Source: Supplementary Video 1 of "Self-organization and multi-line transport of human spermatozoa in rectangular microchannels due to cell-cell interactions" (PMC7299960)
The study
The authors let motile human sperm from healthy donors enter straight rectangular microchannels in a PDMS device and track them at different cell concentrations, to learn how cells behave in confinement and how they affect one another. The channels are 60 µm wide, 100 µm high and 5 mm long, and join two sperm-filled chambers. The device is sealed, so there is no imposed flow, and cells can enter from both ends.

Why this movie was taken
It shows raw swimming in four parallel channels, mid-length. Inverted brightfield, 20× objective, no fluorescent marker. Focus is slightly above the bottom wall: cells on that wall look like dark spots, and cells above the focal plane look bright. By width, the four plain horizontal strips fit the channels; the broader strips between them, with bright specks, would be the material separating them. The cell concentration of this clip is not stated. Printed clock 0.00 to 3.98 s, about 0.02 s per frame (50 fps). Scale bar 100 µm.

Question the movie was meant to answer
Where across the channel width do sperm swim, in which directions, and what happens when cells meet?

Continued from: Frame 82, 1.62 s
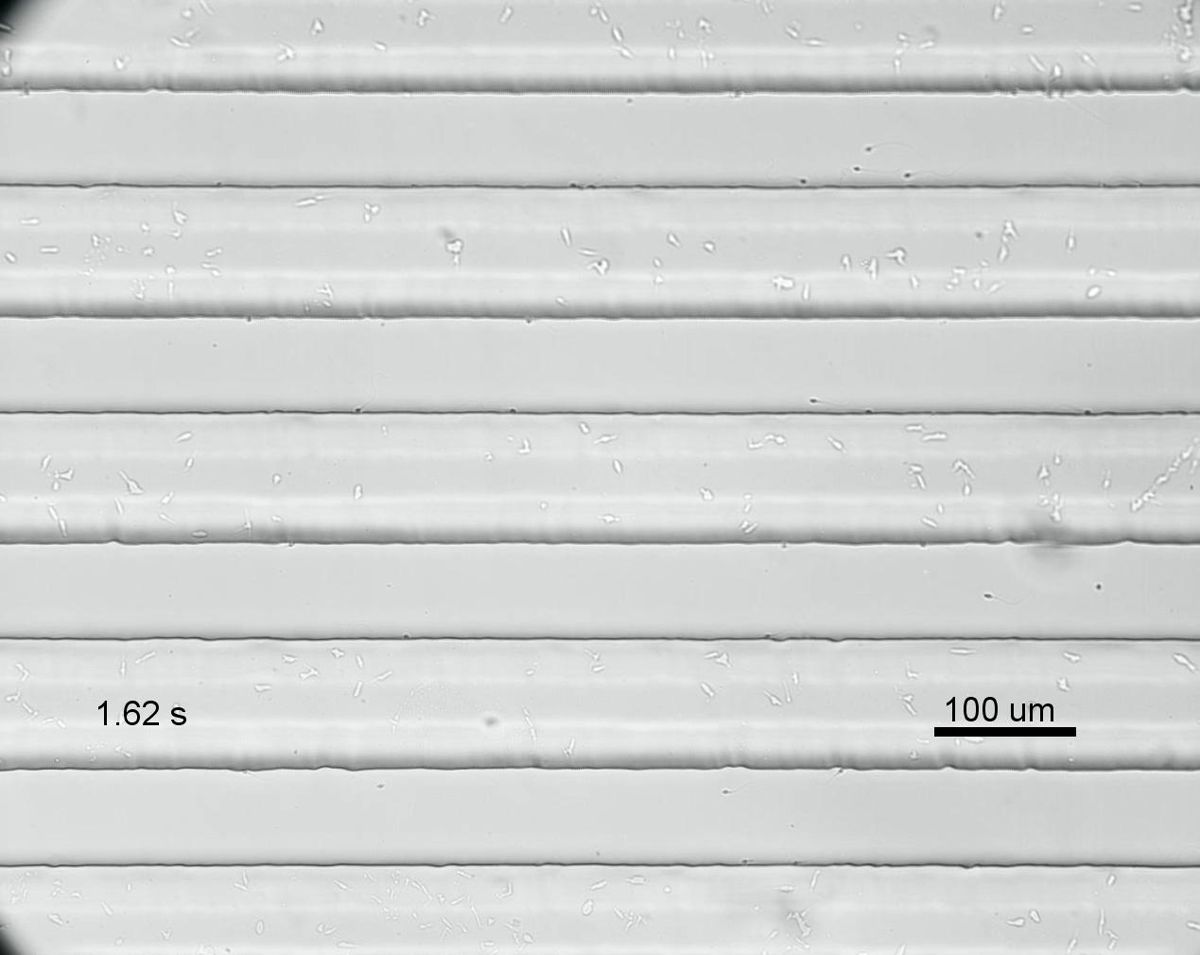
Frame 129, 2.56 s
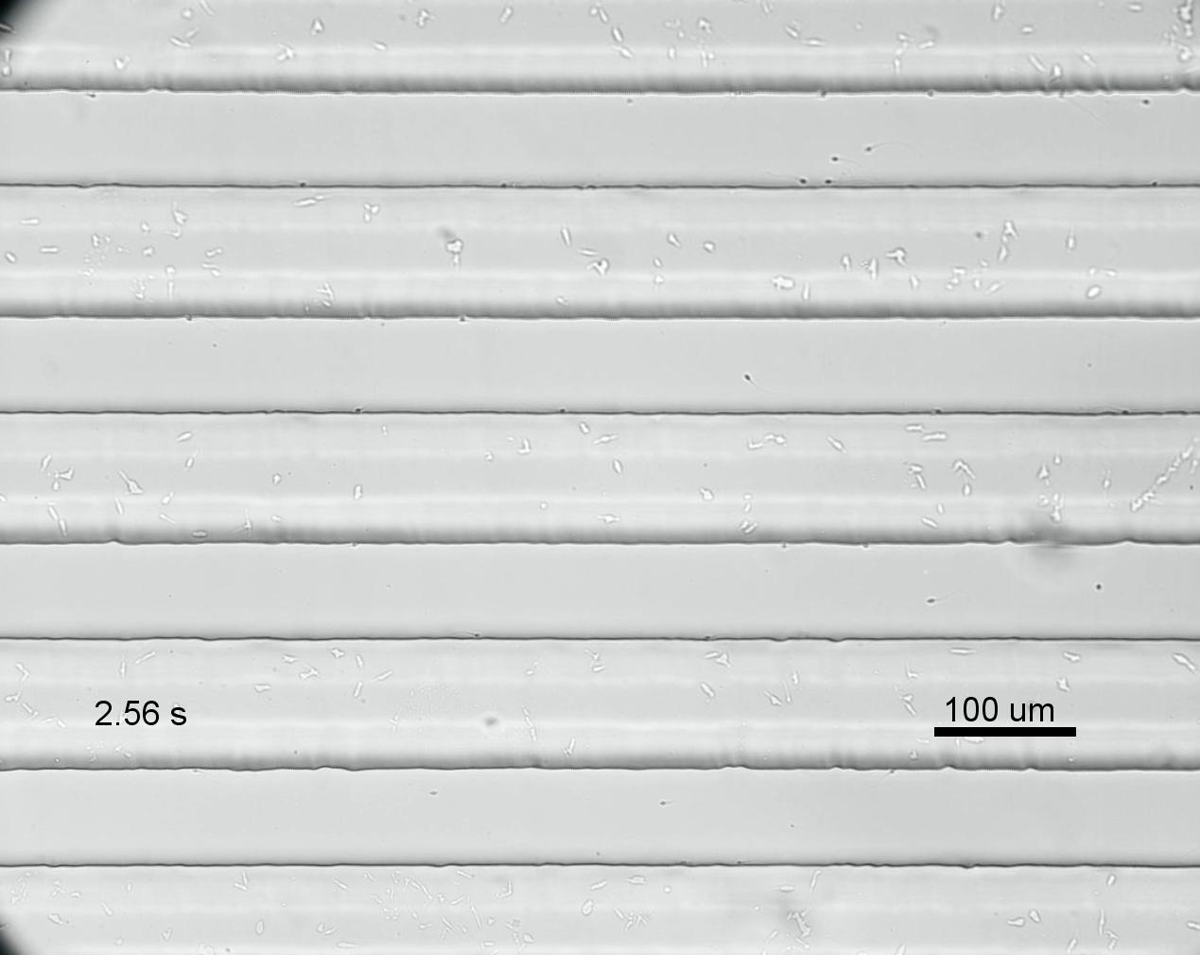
Wall capture and wall departure are now both established in this population. The second channel's deflected cell did not fall back to its wall. It has swum about 47 µm lengthwise, and its distance from that wall has grown from roughly 9 to 26 µm. The fourth channel's two displaced sperm behave alike, travelling about 38 and 45 µm and lying about 18 and 25 µm from their wall. Viscosity leaves no momentum from a collision, so a brief contact probably acts by resetting heading, after which each cell's flagellum carries it on.

After its meeting in the first channel, one wall cell also moves off, but only by about 6 µm before running almost parallel to the wall. It had also just passed a fixed mark there, so the cause is less clear.

The first channel's drifting sperm shows the reverse. It travels about 55 µm and now lies within a few micrometres of its side wall, probably being captured, with a fixed head about 18 µm ahead. Farther along that wall, opposing cells pass at about 2.5 s without either shifting; one looks brighter, so it was probably higher up and they may not have touched.

The third channel's wall cells advance another 44–50 µm while its interior swimmer covers about 40 µm the other way.

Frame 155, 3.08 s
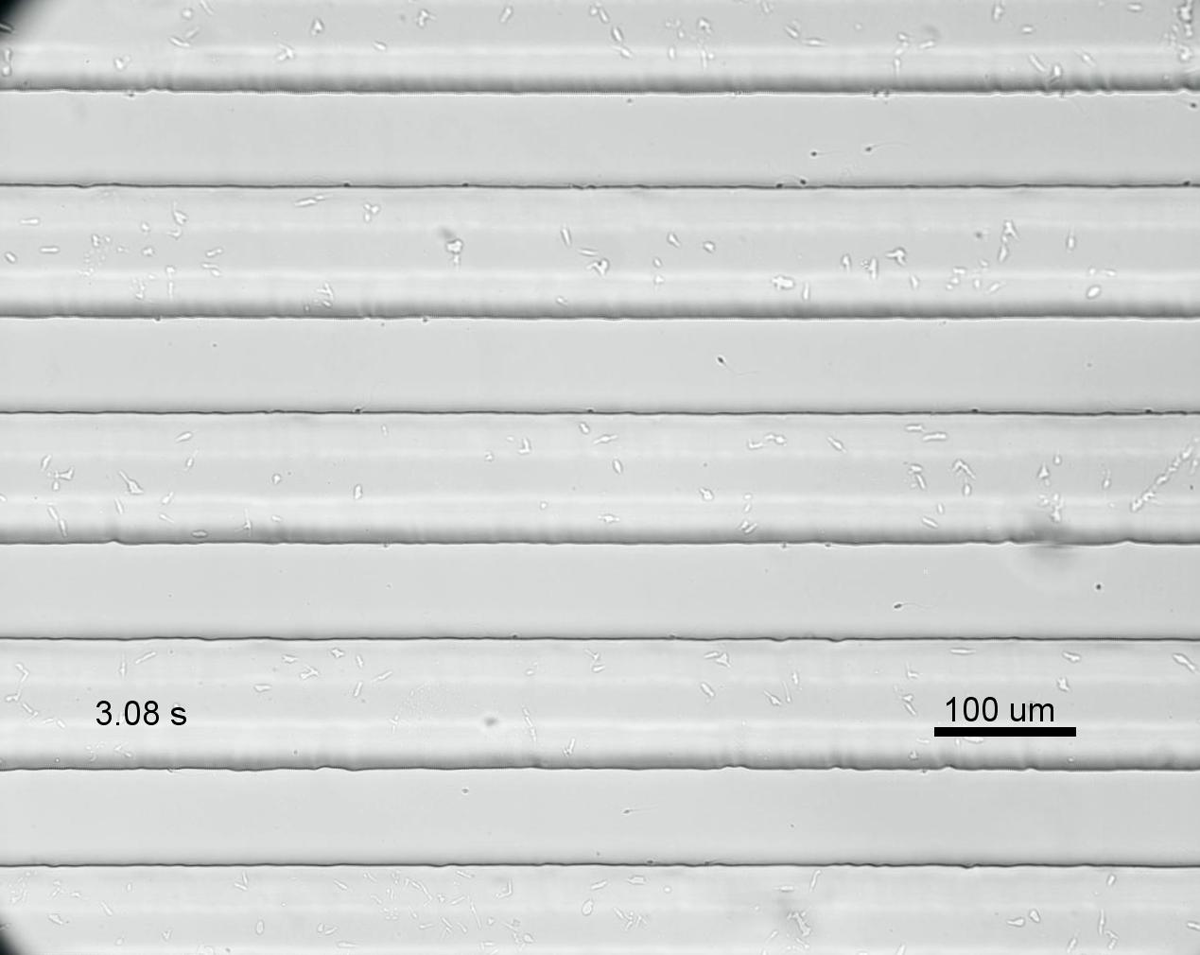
Sperm at the walls can pass obstacles without losing the wall, while the cell that left its wall now crosses the channel unaided. In the first channel, the sperm being captured reaches the fixed head, slips between it and the wall at about 2.8 s, and emerges about 16 µm beyond, still at the wall. It travelled roughly 35 µm (about 65 µm/s), so the obstacle did not slow it. The fixed sperm's flagellum keeps beating while its head stays put, so it is alive and tethered. A meeting alone therefore need not cause departure: here the swimmer had room on the wall side, unlike cells that meet nose to nose. Height in the 100 µm depth may matter too.

The second channel's departed sperm passes the midline, about 20 µm farther along and 12 µm farther across, now roughly 30 µm from the opposite wall. Its oblique course without a visible neighbour supports the idea that its own flagellar thrust carries it over.

The third channel's wall cells advance about 22 and 27 µm, with the interior cell going the other way. In the fourth channel the two displaced sperm swim toward each other from opposite directions, while wall cells also run both ways.

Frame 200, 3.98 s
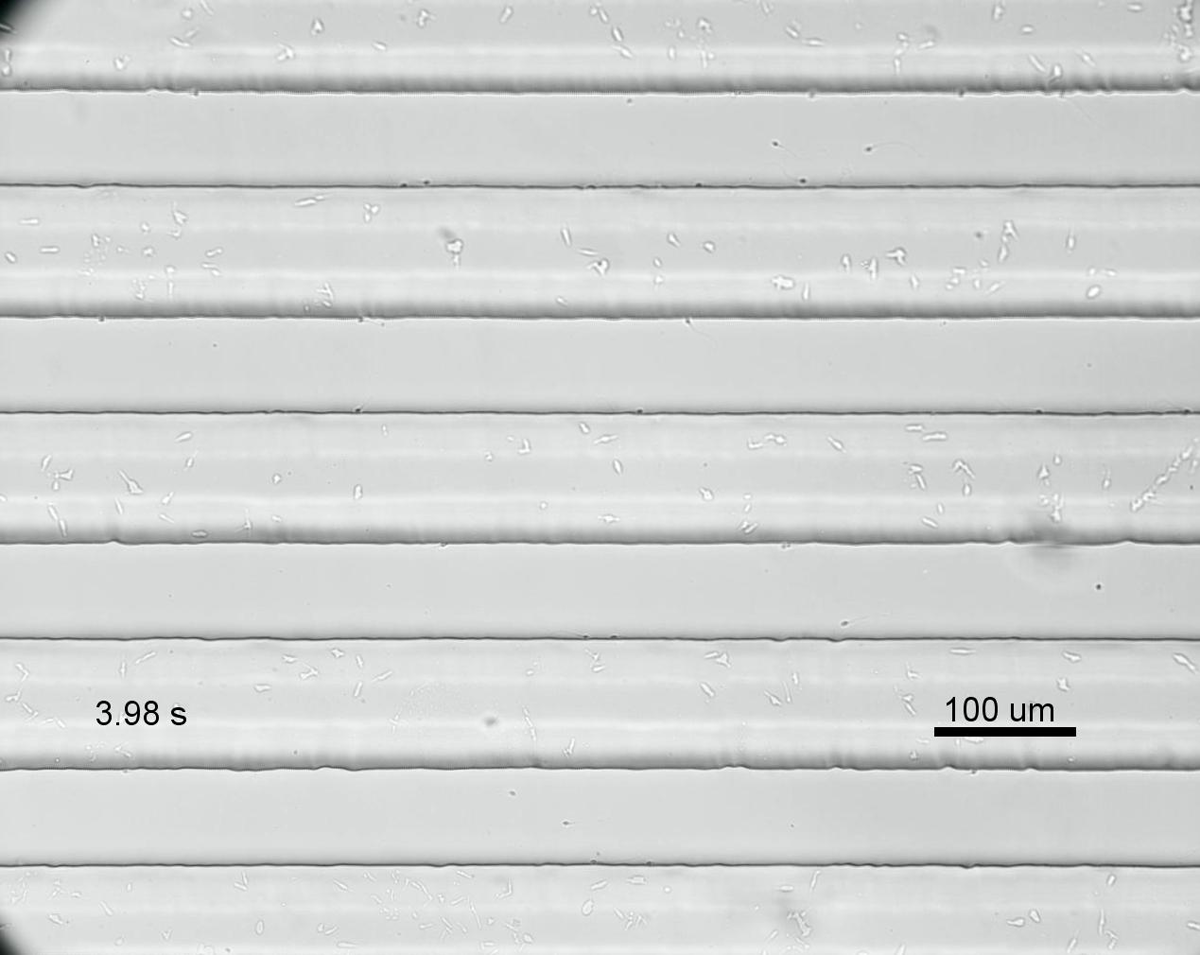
The sperm deflected from one wall of the second channel has now crossed to the other side, completing the path predicted from its oblique heading. It advances about 23 µm along the channel and 28 µm across (roughly 40 µm/s), reaching within a few micrometres of the opposite wall near the end. No visible neighbour steers it, so continued flagellar thrust is enough to explain the crossing. Whether this wall captures it remains unknown, because the clip ends on arrival.

Encounters at walls still end differently. In the first channel, opposing cells on one wall pass at about 3.2 s and both stay there, probably at different heights. On the other wall, a head-on pair meets at about 3.8 s and one cell is lifted about 3 µm inward; the clip ends before its fate is known. In the third channel, a wall swimmer nearing a fixed head slows from roughly 45 to 20 µm/s, so an obstacle can also hold traffic up.

The third channel's interior swimmer drifts sideways as it covers about 36 µm lengthwise, ending roughly 12 µm from a side wall. The two wall cells followed there still hold, gaining about 40 and 50 µm the opposite way. The fourth channel's two displaced sperm approach each other about 20 µm apart laterally and have not met.

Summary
Human sperm drive themselves by dynein-powered flagellar bending, with negligible inertia, and side walls guide most of those seen moving. From 0.10 s cells swam both ways within single channels while other heads stayed fixed, so bulk flow does not explain the travel. In the second channel, an interior sperm reached a side wall at about 0.7 s and followed it for the rest of the clip. In other work, hydrodynamic forces and steric repulsion together hold sperm near boundaries (PMC4876399). Two wall cells in the third channel kept to their walls throughout, at roughly 40–55 µm/s. Two-way traffic on one wall also makes cells collide. Head-on meetings in the fourth channel (about 0.4 and 0.7 s) and the second (about 1.2 s) each ended with one cell keeping the wall and the other passing on the interior side and swimming away. The second channel's deflected sperm crossed to within a few micrometres of the opposite wall by 3.98 s. Other meetings caused no departure. Interior swimmers stay dark, so many are probably on the channel floor, and wall swimmers near the floor may be following the corner.

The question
Largely, for this sparse clip. Roughly 25 moving heads are detectable at a time, and about 80–90% lie within 9 µm of a side wall, where even spreading would put about a quarter; cells out of focus may be missed. They swim both ways, often on the same wall. As for meetings, three clear head-on contacts were each followed by one cell's lasting departure. A fourth, in the first channel (about 1.3 s), preceded a shallow one, and a fifth (about 3.8 s) lifted a cell just before the end. Opposing cells passed at about 2.5 and 3.2 s, and moving cells passed fixed heads at about 0.6 and 2.8 s, without leaving. Contact therefore probably scatters cells when they share the same track and height, though height is not measured and one first-channel sperm left its wall with no visible contact. Concentration does not vary here. In two companion clips with visibly more cells, rough counts put about 80–85% and then 60% of moving heads near walls, as expected if collisions knock cells off.

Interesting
1. The departed second-channel sperm curves: its course steepens from about 20° to 50° to the channel axis. The third channel's interior sperm, travelling the same way, finally veers to the opposite side. This could reflect individual beat asymmetry or different rolling. Moderately sure of the curves, unsure of the cause; high-speed 3D flagellar tracking of many cells would test it.

2. In the three clear collisions the cell nearer the wall stays and the one passing inside leaves. The one that stays may be whichever head is closer to the wall, or whose flagellum slants more inward, as one fourth-channel wall sperm's does (2.56 s). Fairly sure of the outcome, low confidence in the rule; measure head distance and flagellar angle before many collisions, at higher magnification.

3. Fixed heads at walls could inflate apparent accumulation and act as obstacles: one third-channel swimmer slows beside one after about 3.3 s. At least the first channel's fixed wall sperm is alive, since its flagellum beats, while the flagellum near the first channel's interior fixed head hardly moves. Viability dye, anti-adhesive coating and counting only moving cells would separate tethered from dead cells.

